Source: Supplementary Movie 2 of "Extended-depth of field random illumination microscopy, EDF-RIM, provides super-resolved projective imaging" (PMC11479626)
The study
The authors build a fluorescence microscope that lights the sample with many random speckle patterns and computes an image from the variance of the raw frames (RIM). They compare a version that sweeps focus through the depth within one camera exposure (EDF-RIM) with conventional plane-by-plane 2D-RIM, on cells and tissues.

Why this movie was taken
It is the 2D-RIM half of a pair; Supplementary Movie 1 is the EDF-RIM half. It shows a living Drosophila embryo during gastrulation, at the onset of mitotic domain formation. The single grey channel is Myosin II tagged with TagRFP (Myosin:TagRFP); brighter means more myosin signal. No treatment is mentioned. Planes were acquired one after another and summed into a projection about 13 µm deep. One panel, 6 frames. The white arrow was added by the authors to mark a myosin-based cytokinetic ring in a dividing cell. Frame interval and scale are not given, and no clock or scale bar is visible in the frames supplied.

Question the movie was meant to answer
What does the myosin signal, including at the arrow, do over time, and how well can it be followed with this acquisition mode?

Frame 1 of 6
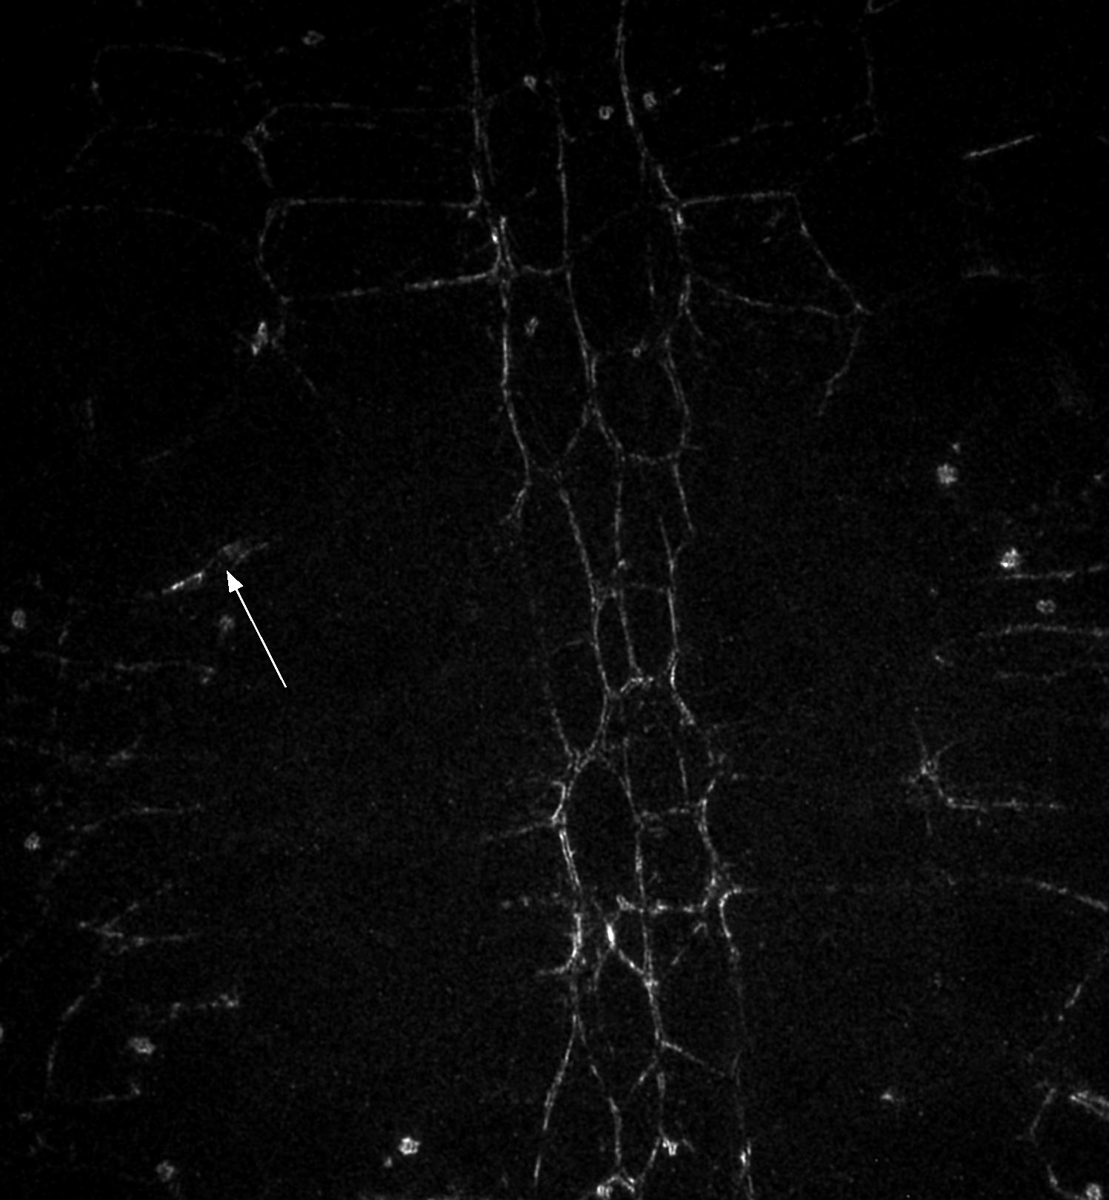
This is the surface epithelium of a gastrulating Drosophila embryo, where non-muscle Myosin II pulls on actin in two settings. At cell junctions it tensions the cortex and helps remodel contacts; in dividing cells it assembles into an equatorial ring that constricts to separate the daughters. Once gastrulation begins, groups of cells enter mitosis together as mitotic domains, so both uses can occur side by side. The movie tests whether plane-by-plane 2D-RIM can follow these changing structures.

Now junctional myosin is strongest in a narrow strip of small cells elongated along its length, probably the ventral midline, with nearly continuous cables along its sides. Such cables are known to flank the mesectoderm, the midline neural precursors (PMC12951602). In places the cable is doubled, consistent with each neighbour contributing its own cortical layer. Wide areas beside the strip have almost no junctional signal; their cells may be rounding for mitosis, have little myosin, or lie outside the summed depth.

At the arrow, a forked myosin patch lies by the tip, running into a brighter straight piece, and a fainter streak lies farther along the midline direction. In the paired EDF-RIM movie, rings of flank cells lie parallel to the midline, with two brighter edges where the furrow cuts in. Patch and streak may therefore be the two edges of one open ring, and the straight piece a cell contact. On the opposite flank, a faint band ending in a brighter edge is probably another open ring. The small compact annuli elsewhere could be midbody remnants or leftovers of cellularization.

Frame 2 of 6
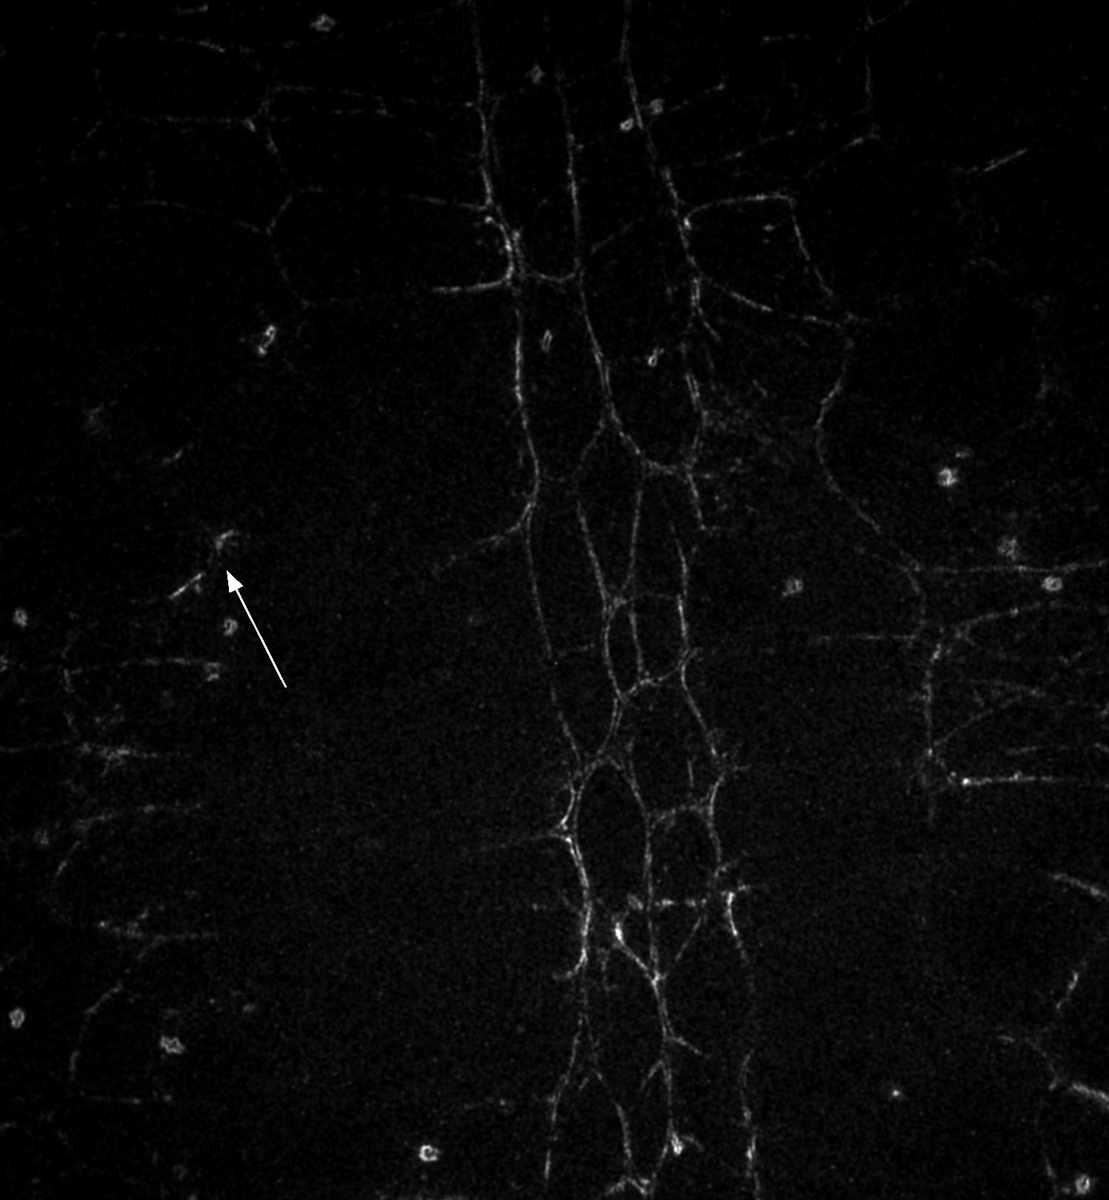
The cytokinetic rings are probably constricting. In the marked cell, the patch at the arrow has condensed into a bright hook and the streak across the cell has brightened, and these two edges have come about a fifth closer. The straight piece beside the hook has hardly changed length, so it behaves more like a cell contact meeting the furrow than a closing ring. The space between the edges is still dark, so joining them into one ring is an inference. On the opposite flank, a second dividing cell now shows both furrow edges with a faint myosin band between them, where only one edge was visible before.

On that same flank, myosin now outlines a long, nearly continuous cell border, where earlier there was little more than a star-shaped vertex and several side junctions. A contact from this border toward the midline strip is also half traced. Either these cells recruited junctional myosin or their apical surfaces moved into the summed depth. A whole border appearing together makes the second likely. Near the strip on the opposite flank, some junctions have faded.

The midline cells keep the same neighbours and their cables persist, shifting slightly sideways together, which suggests tissue drift rather than junction remodelling here.

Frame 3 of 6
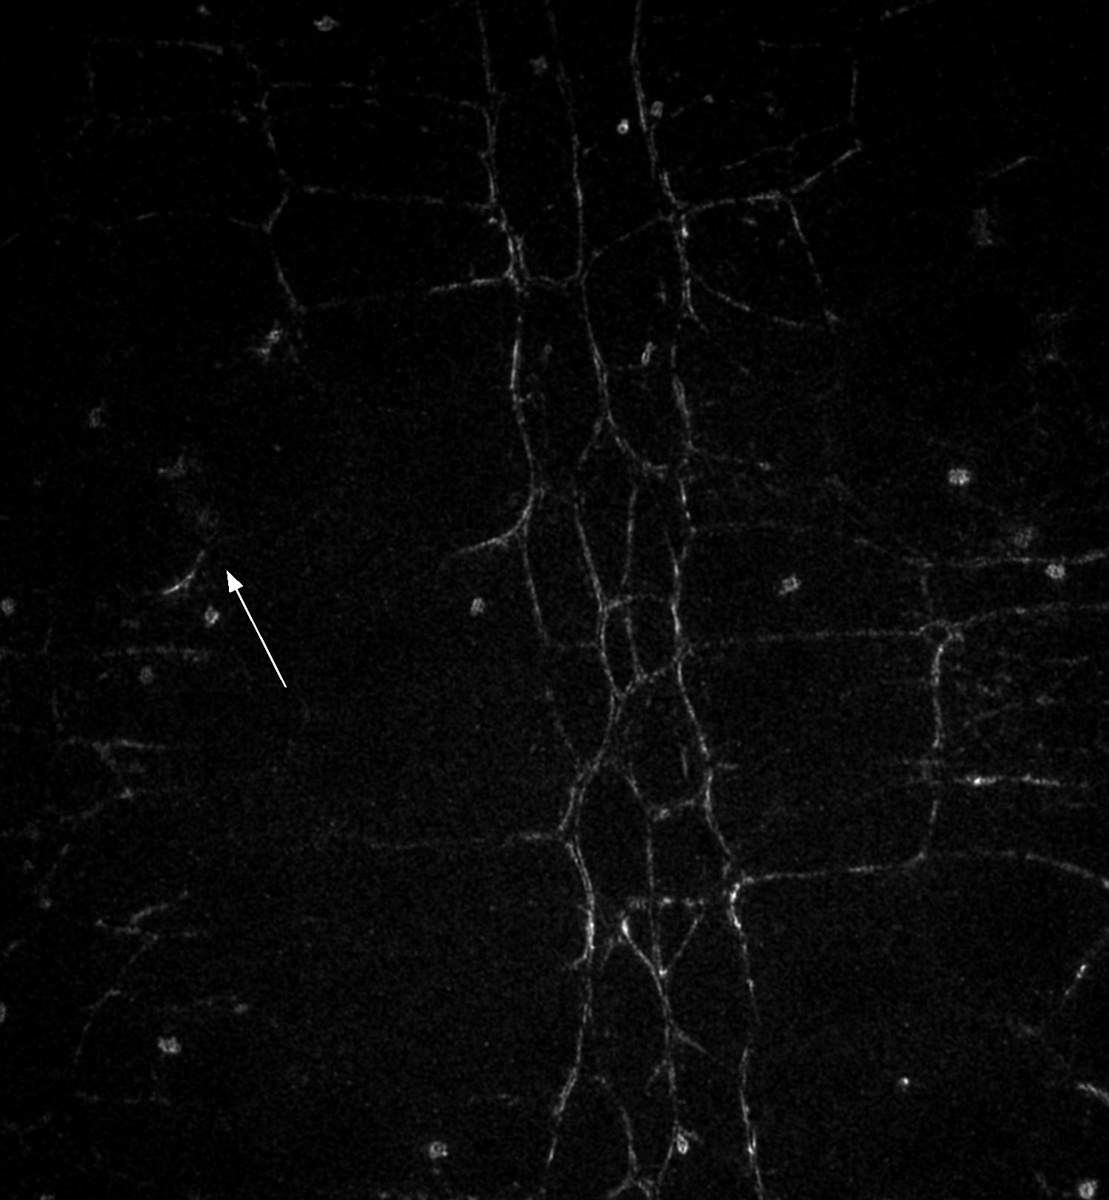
Several flank cells are constricting their cytokinetic rings together, as expected inside a mitotic domain. In the marked cell, the hook has become a fainter patch nearer the opposite streak, so the two edges are about a third closer than in the last frame, and faint myosin now joins them. On the opposite flank, two rings seen edge-on have shortened to less than half their last length and brightened, one of them into a compact bar. The same change in three cells makes tilt or drift an unlikely explanation. The marked cell's straight piece now curves up toward the ring, probably a contact drawn along by the furrow.

Large epithelial cells beside the midline strip are also showing more of their outlines. On the flank opposite the arrow, two long junctions now run from the midline cable to the outer border, enclosing one broad area. The upper one was half traced before, and the lower one was faint at the start of the movie and missing in the last frame. Higher on that flank, the long curved border has faded. Whole contacts coming and going fit apical surfaces moving through the summed depth, perhaps as cells change height or round up, better than separate myosin recruitment.

The strip's cell contacts remain largely unchanged.

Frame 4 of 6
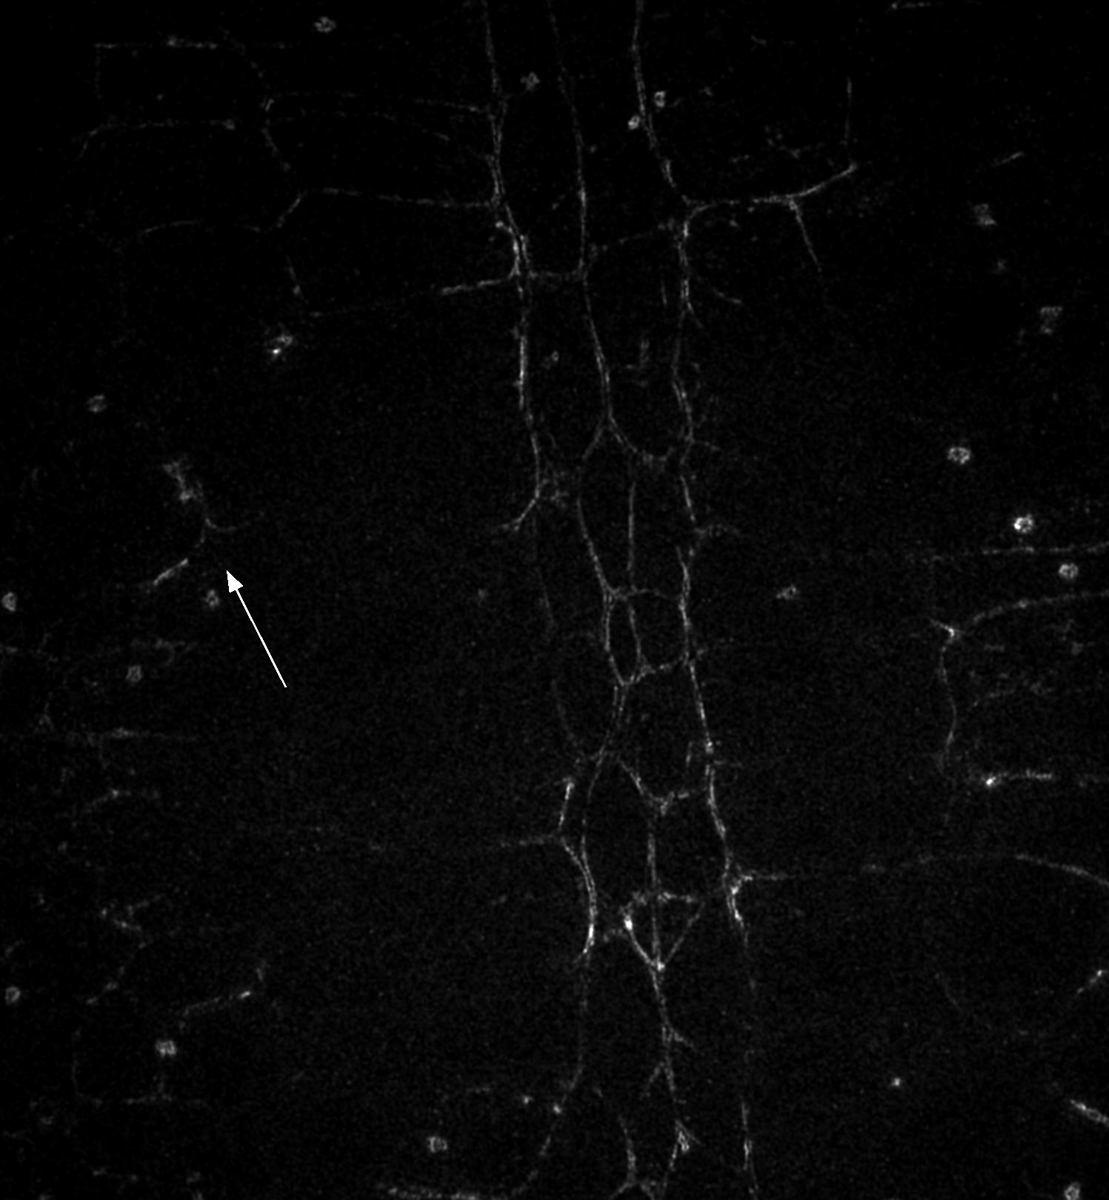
The rings are nearing closure. In the marked cell, the two myosin edges have met as one short, bright, knotted bar, about half as long as the last distance between them. On the opposite flank, one ring has shrunk to a compact annulus and the other to a close pair of bright dots. A thin three-armed myosin strand now lies between the marked bar and the straight piece. It looks like a meeting point of cell borders, probably the daughters' cortices and a neighbour drawn in behind the furrow, rather than part of the ring.

The broad area beside the midline strip is losing its myosin outline almost as quickly as it gained it. Its upper junction with the strip has gone, leaving a short stub at the outer vertex, while the lower junction is faint between its ends and the outer border is weaker. Such rapid appearance and loss fits an apical surface moving through the sampled depth. Mitotic rounding could add to this, since rounding cells in other *Drosophila* epithelia lower E-cadherin at their junctions (PMC7132200), but no rounded outline is clear in this area.

The midline cells keep their neighbours, although their side cables are fainter toward one end.

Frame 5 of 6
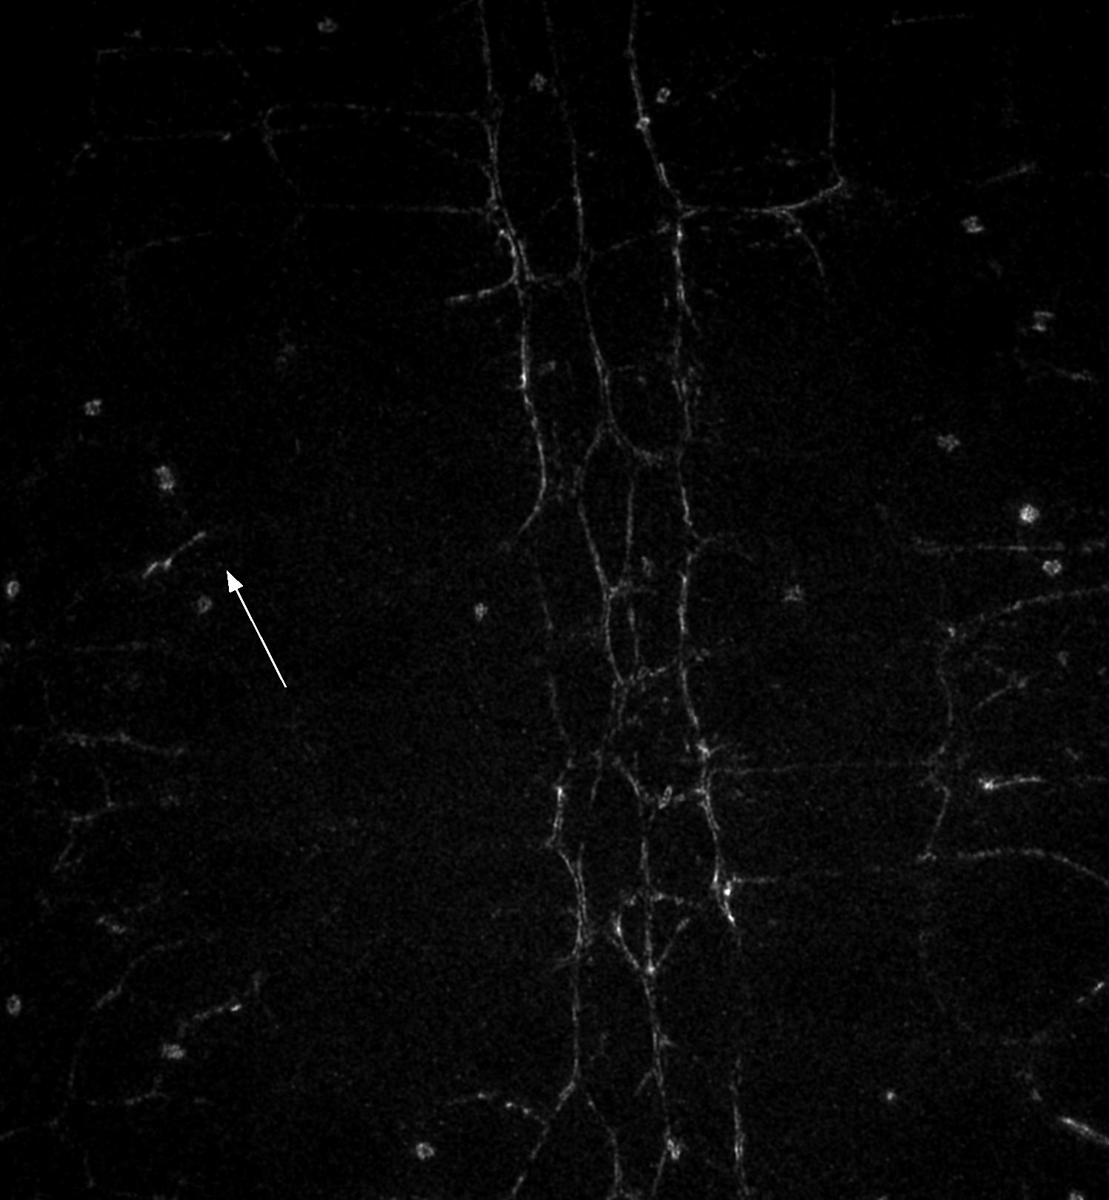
The marked cell's ring has constricted to a compact annulus, in the place where the short bar lay in the last frame. It now matches the closed rings on the opposite flank, which have kept their small size, so these annuli are probably fully constricted rings or young midbodies. The three-armed strand has mostly faded; its lower arm seems to have joined the straight piece into one longer band that leads toward the annulus. This band is probably the contact beside the new daughters, so its greater length does not argue against closure.

The flank cells beside the midline strip still show their borders only intermittently. A faint, nearly straight junction now links the midline cable to the outer border, which can be traced down to the lower junction. This contact crosses what looked like one broad cell, so that area probably holds two cells. A new daughter-cell boundary is possible, but no constricting ring was seen there, and the previous frame already had a faint stub at the cable and a kink at the outer border. A pre-existing contact coming into the sampled depth fits better.

The midline cells mostly keep their arrangement.

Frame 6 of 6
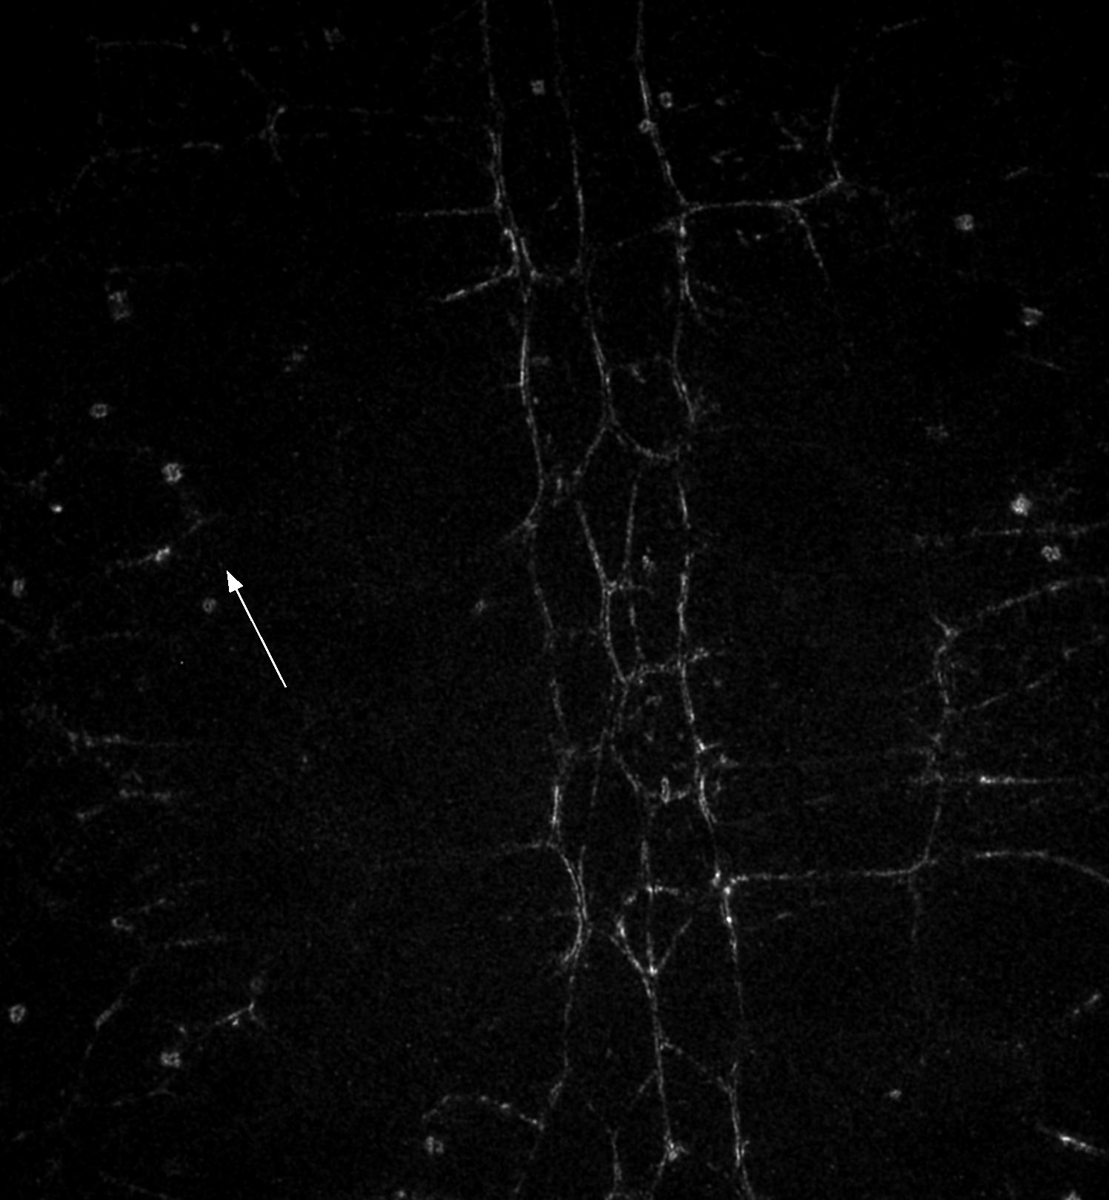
The dividing cells have finished ring constriction but not visibly separated. The marked ring remains a compact annulus, like those on the opposite flank, and none shrinks much further, as expected if each ring has stalled around a midbody; abscission is not shown. Nearer the arrow, the neighbouring band has dimmed to one bright focus with faint tails, which is probably a spot on a cell contact rather than the ring. Since the first frame, junctions on either side of the dividing group opposite the arrow have drawn together by about a fifth along the midline direction, while the strip beside them has shortened by less than 5%. Furrowing cells may be pulling their neighbours in, or the surface there may be folding.

The large flank cells still do not hold a steady myosin outline. The lower junction from the midline cable to the outer border has become brighter and nearly continuous, while the one above it has faded to a trace with short stubs at its ends. Uniform rise or fall of the whole apex would not do this. The surface may be tilting through the sampled planes, or myosin may be changing separately on each junction. A contact on the other side of the strip also reappears.

The midline network largely persists, although a diagonal contact near one end has become clearer. Across the movie, this acquisition follows the stable cables well but catches each ring at only a few steps.

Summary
Myosin II tensions cell junctions in this gastrulating epithelium and forms the rings that constrict between daughter cells. Frame interval is not given, so times are frame numbers. From frames 1 to 6, the narrow strip of small cells, probably the ventral midline, kept its long myosin cables and mostly the same neighbours. It drifted slightly sideways between frames 1 and 2, and its brightest myosin dimmed gradually by about a fifth, as bleaching would do. Beside it, flank cells completed ring constriction. In the marked cell, two myosin edges far apart in frames 1 and 2 approached (frame 3), met as a short bar (frame 4) and became a compact annulus (frames 5 and 6). Two cells on the opposite flank did the same, reaching the compact state by frame 4. The straight piece nearest the arrow is probably a neighbouring cell contact. Large flanking cells were outlined only intermittently; apical surfaces moving through the sampled depth probably explain much of this, although local myosin change is possible.

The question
Junctional myosin in the midline strip can be followed through every frame. At the arrow, the distance between the ring's edges fell by about a fifth by frame 2, by half by frame 3 and by about three quarters by frame 4, before the annulus formed. Pairing the edges in frames 1 and 2 is an inference, because no myosin is seen between them; in frames 3 and 4 it is. So closure is probably shown, but in only three or four steps, among other contacts that come and go. In the paired EDF-RIM movie of other cells, two rings narrow smoothly through 35 frames, one by about three quarters, and both edges can be followed. The authors report more than tenfold denser measurements there and call the 2D-RIM result jittery. Coarse time sampling is therefore the main limit here. Without an interval or scale, the closure speed cannot be given.

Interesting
First, three rings on both sides of the midline closed within about two frames of each other, all lying roughly parallel to the midline. Ectoderm cells beside the mesectoderm are known to align their spindles mainly dorsal-ventrally (PMC12951602), which would give this orientation. That these are the same cells is a guess; a spindle marker with a mesectoderm marker would test it.

Second, junctions on either side of the dividing group opposite the arrow drew together by about a fifth along the midline, while the strip shortened by less than 5%. Closing furrows may pull neighbours in, or the tissue may be folding. Mitotic cells in this embryo expand their apices and can buckle their neighbours (PMC12527948). Volumetric imaging with a membrane marker, with division blocked in some embryos, would separate these. The strip may resist because its side cables carry high tension, as measured at the mesectoderm boundary in other work (PMC12951602); laser cuts would test that here.

Third, the rings end as annuli that match many already scattered over the flanks in frame 1. Those may be midbody remnants of earlier divisions, though leftovers of cellularization are possible. A midbody marker and tracking from cellularization onward would tell.

